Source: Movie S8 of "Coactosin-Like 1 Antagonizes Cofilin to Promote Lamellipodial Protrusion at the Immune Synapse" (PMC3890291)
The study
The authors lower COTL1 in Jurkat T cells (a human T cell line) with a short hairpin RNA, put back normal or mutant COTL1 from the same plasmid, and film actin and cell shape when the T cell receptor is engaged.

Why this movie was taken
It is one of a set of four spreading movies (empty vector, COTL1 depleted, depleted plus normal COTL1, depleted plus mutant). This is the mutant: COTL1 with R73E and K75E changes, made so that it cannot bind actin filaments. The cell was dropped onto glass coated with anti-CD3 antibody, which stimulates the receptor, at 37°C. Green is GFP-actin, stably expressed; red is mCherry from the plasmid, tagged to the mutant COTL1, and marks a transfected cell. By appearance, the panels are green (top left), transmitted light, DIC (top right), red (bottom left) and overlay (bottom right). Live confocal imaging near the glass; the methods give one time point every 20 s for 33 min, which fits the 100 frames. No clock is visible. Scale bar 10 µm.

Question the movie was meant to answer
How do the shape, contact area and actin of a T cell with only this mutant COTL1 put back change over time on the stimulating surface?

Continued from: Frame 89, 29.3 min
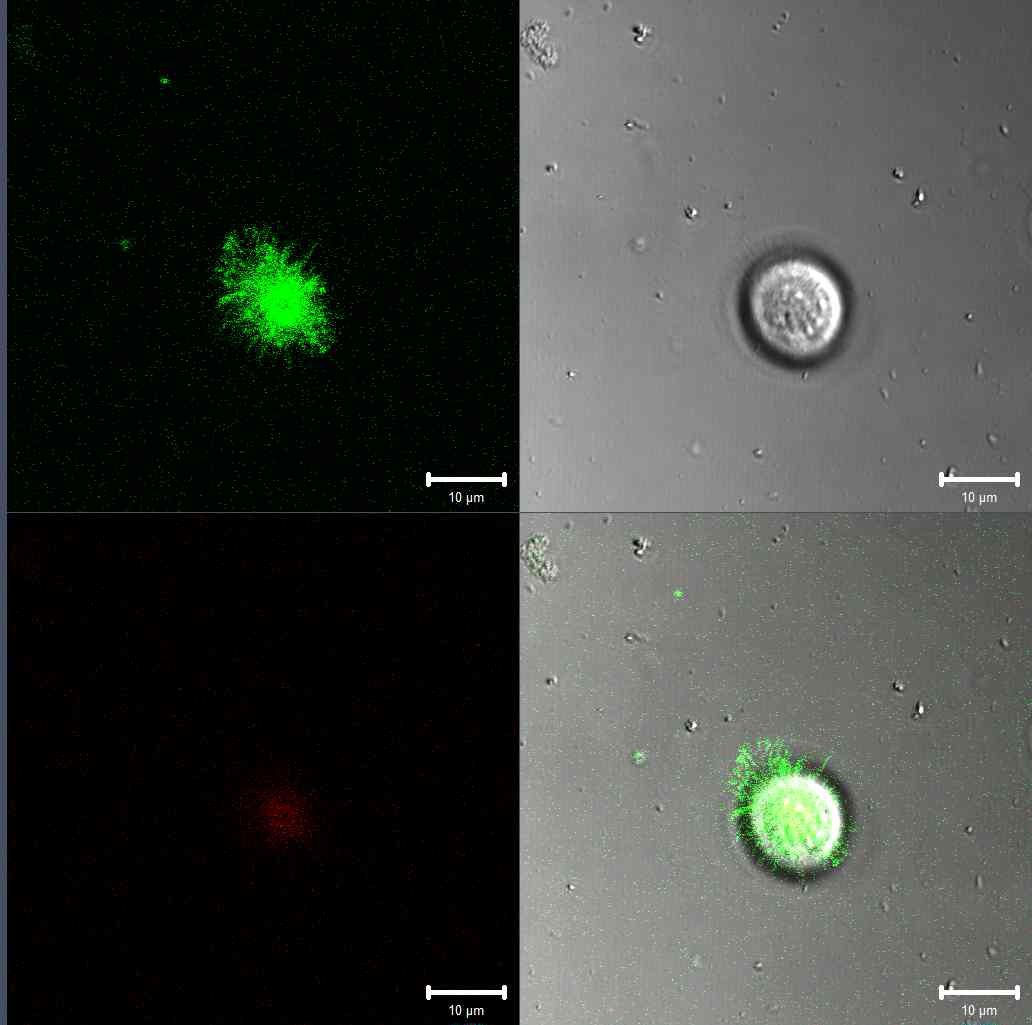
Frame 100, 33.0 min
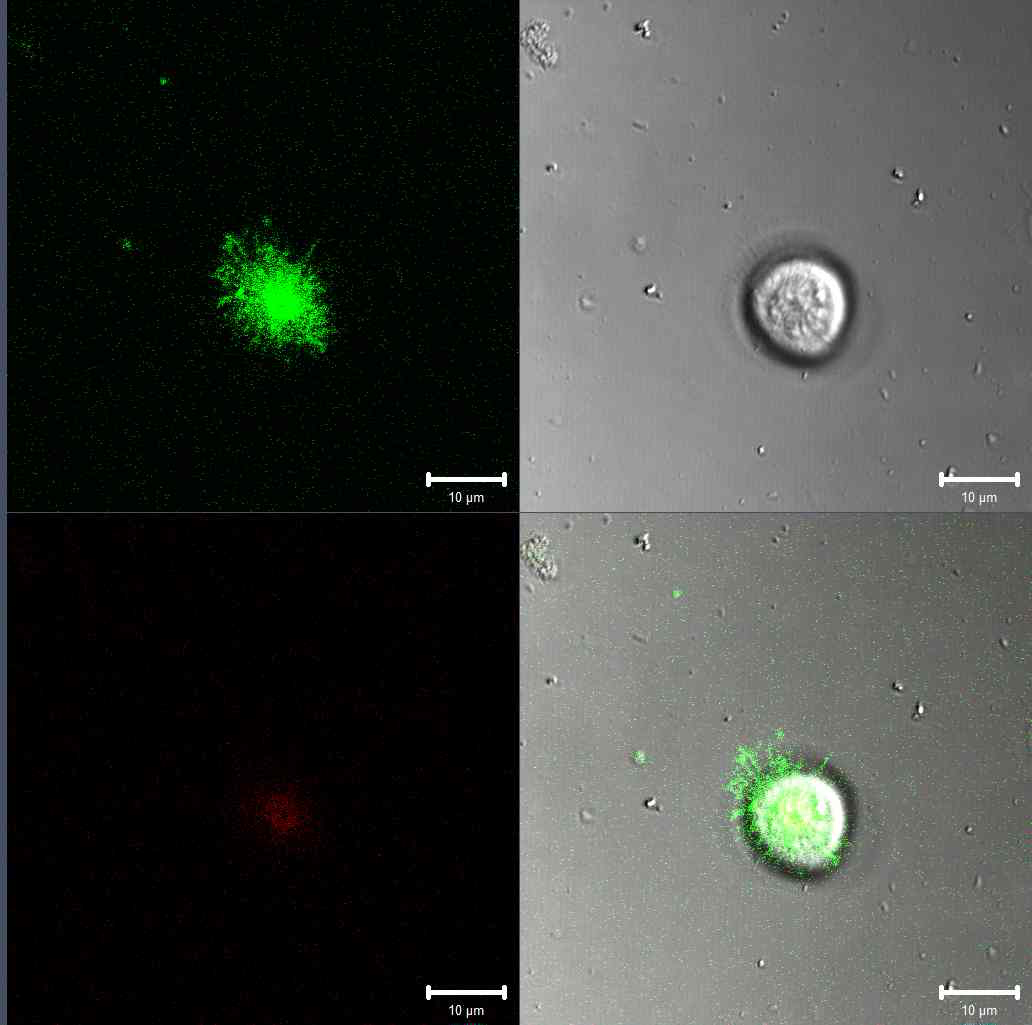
The cell ends the film still stalled: it keeps turning over actin at the contact but never converts this into spreading. The large tuft keeps its overall actin and most tips, though as separate strands. Where its longest spike had disappeared, actin returns at about 30.7 min and remains as an isolated spot near the old tip. That fits a fibre still tethered to the anti-CD3 and refilling with actin, or a filopodium regrowing, better than a fragment simply left behind. The thin flank spike persists, so not all processes are being lost. The blunt corner does not recover its actin. Instead, from about 32 min the body draws into a slight point facing a thick spike at the edge of the tuft, so the tuft side probably still tethers the cell.

Both GFP-actin and mutant COTL1 now fill the centre, the mutant by about 30.3 min, with no edge enrichment. Over 33 min this cell formed a ring, spikes and a transient lobe, but no sustained lamellipodium. In the companion films the empty-vector cell and two normal-COTL1 cells spread into broad actin-rimmed discs within about 4 min, whereas the depleted cell did not. The vector cell later rounded up over spikes too, so the missing early spreading, not the final sphere, is the telling difference. That fits a need for COTL1's filament binding, probably to stabilize edge actin, but so few cells cannot prove it.

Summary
A T cell normally reads anti-CD3 as an antigen-presenting surface: receptor signalling drives Arp2/3-branched actin outward, while retrograde flow and myosin pull inward. Here, outward growth never prevails. At 0 min the cell is elongated and unevenly attached, with GFP-actin densest at its broad end. By 3.3 min it has built a spiky ring about 12 µm across and pushed out a smooth lobe rich in cytoplasm. The body rounds up by about 6.3 min, and the lobe is fully withdrawn by about 8.7 min. From then on the cell remains a sphere about 12 µm wide on a small contact.

Contact actin stays active. Spikes coarsen by 16.3 min, the dense core contracts around largely fixed spike tips by 25 min, and the dim centre closes by about 30 min. Late in the film single processes shorten, refill or brighten while most of the tuft holds. Mutant COTL1 stays diffuse, consistent with lost filament binding. Probably cortical tension outweighs adhesion and weakly stabilized edge actin.

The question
This cell does not spread into a disc. It goes from elongated (0 min), through lobed (1.7-8.3 min), to a stable sphere (about 9-33 min). Its GFP-actin footprint rises only from about 130 to 200 µm², lobe included, by 3.3 min, and falls to about 140 µm² by 33 min. The dense core roughly halves from its 3.3 min size. Actin forms a ring and spikes but no sustained lamellipodium; the frames at 3.3, 7.7, 16.3 and 33 min show this best.

The companion films give the contrast, if filmed at the same rate. The empty-vector cell spreads to about 590 µm² by 3.3 min and two touching normal-COTL1 cells to about 840 µm² together by 4.7 min, both with a broad actin rim. The depleted cell stays near or below 220 µm². The vector cell later shrinks to a spiky footprint under a sphere, so late rounding is not specific to the mutant; the missing spreading phase is. Normal COTL1 is concentrated at parts of the edge and where the two cells meet; the mutant is not concentrated at its edge.

The movie answers the descriptive question for one cell, although contact area is inferred from GFP-actin. Whether filament binding is required is only supported: it needs many cells and matched expression. In gut epithelial cells the same mutant was made at a level similar to normal COTL1, missed the junctions, and still strengthened the barrier, so it is not simply inactive (PMC11260685).

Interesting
1. The early lobe is smooth, granule-poor and gone within about 7 min of appearing. Mutant COTL1 is nearly twice as bright there as in the body, while GFP-actin is about equal. It could be a pressure-driven, bleb-like protrusion; the depleted cell also made smooth lobes in its first 2 min, which hints at a weak or overly contractile cortex. Confidence is moderate. Membrane and myosin II markers, with blebbistatin or ROCK inhibition, would test this.

2. Spike tips around the lobe's old site stay nearly fixed while the core moves away (20.7-25 min). The longest then loses its actin at 28.3-30.3 min, and an actin spot returns near its old tip at 30.7 min. They may be retraction fibres or filopodia bound to anti-CD3, so adhesion may persist without spreading. I am fairly sure of the anchoring, less of the identity. Interference reflection imaging, a membrane marker, fascin or myosin X, and varied anti-CD3 density would help.

3. The early dim centre is seen in GFP-actin but not in mutant COTL1, so it is mainly a lack of filaments. From about 18-19 min both proteins are missing there, and both refill between 25 and about 30 min. An organelle or lifted membrane could be excluding both, then moving or settling. Confidence is low for the cause, because focus drift could contribute. TIRF with membrane, centrosome and granule markers would distinguish these.

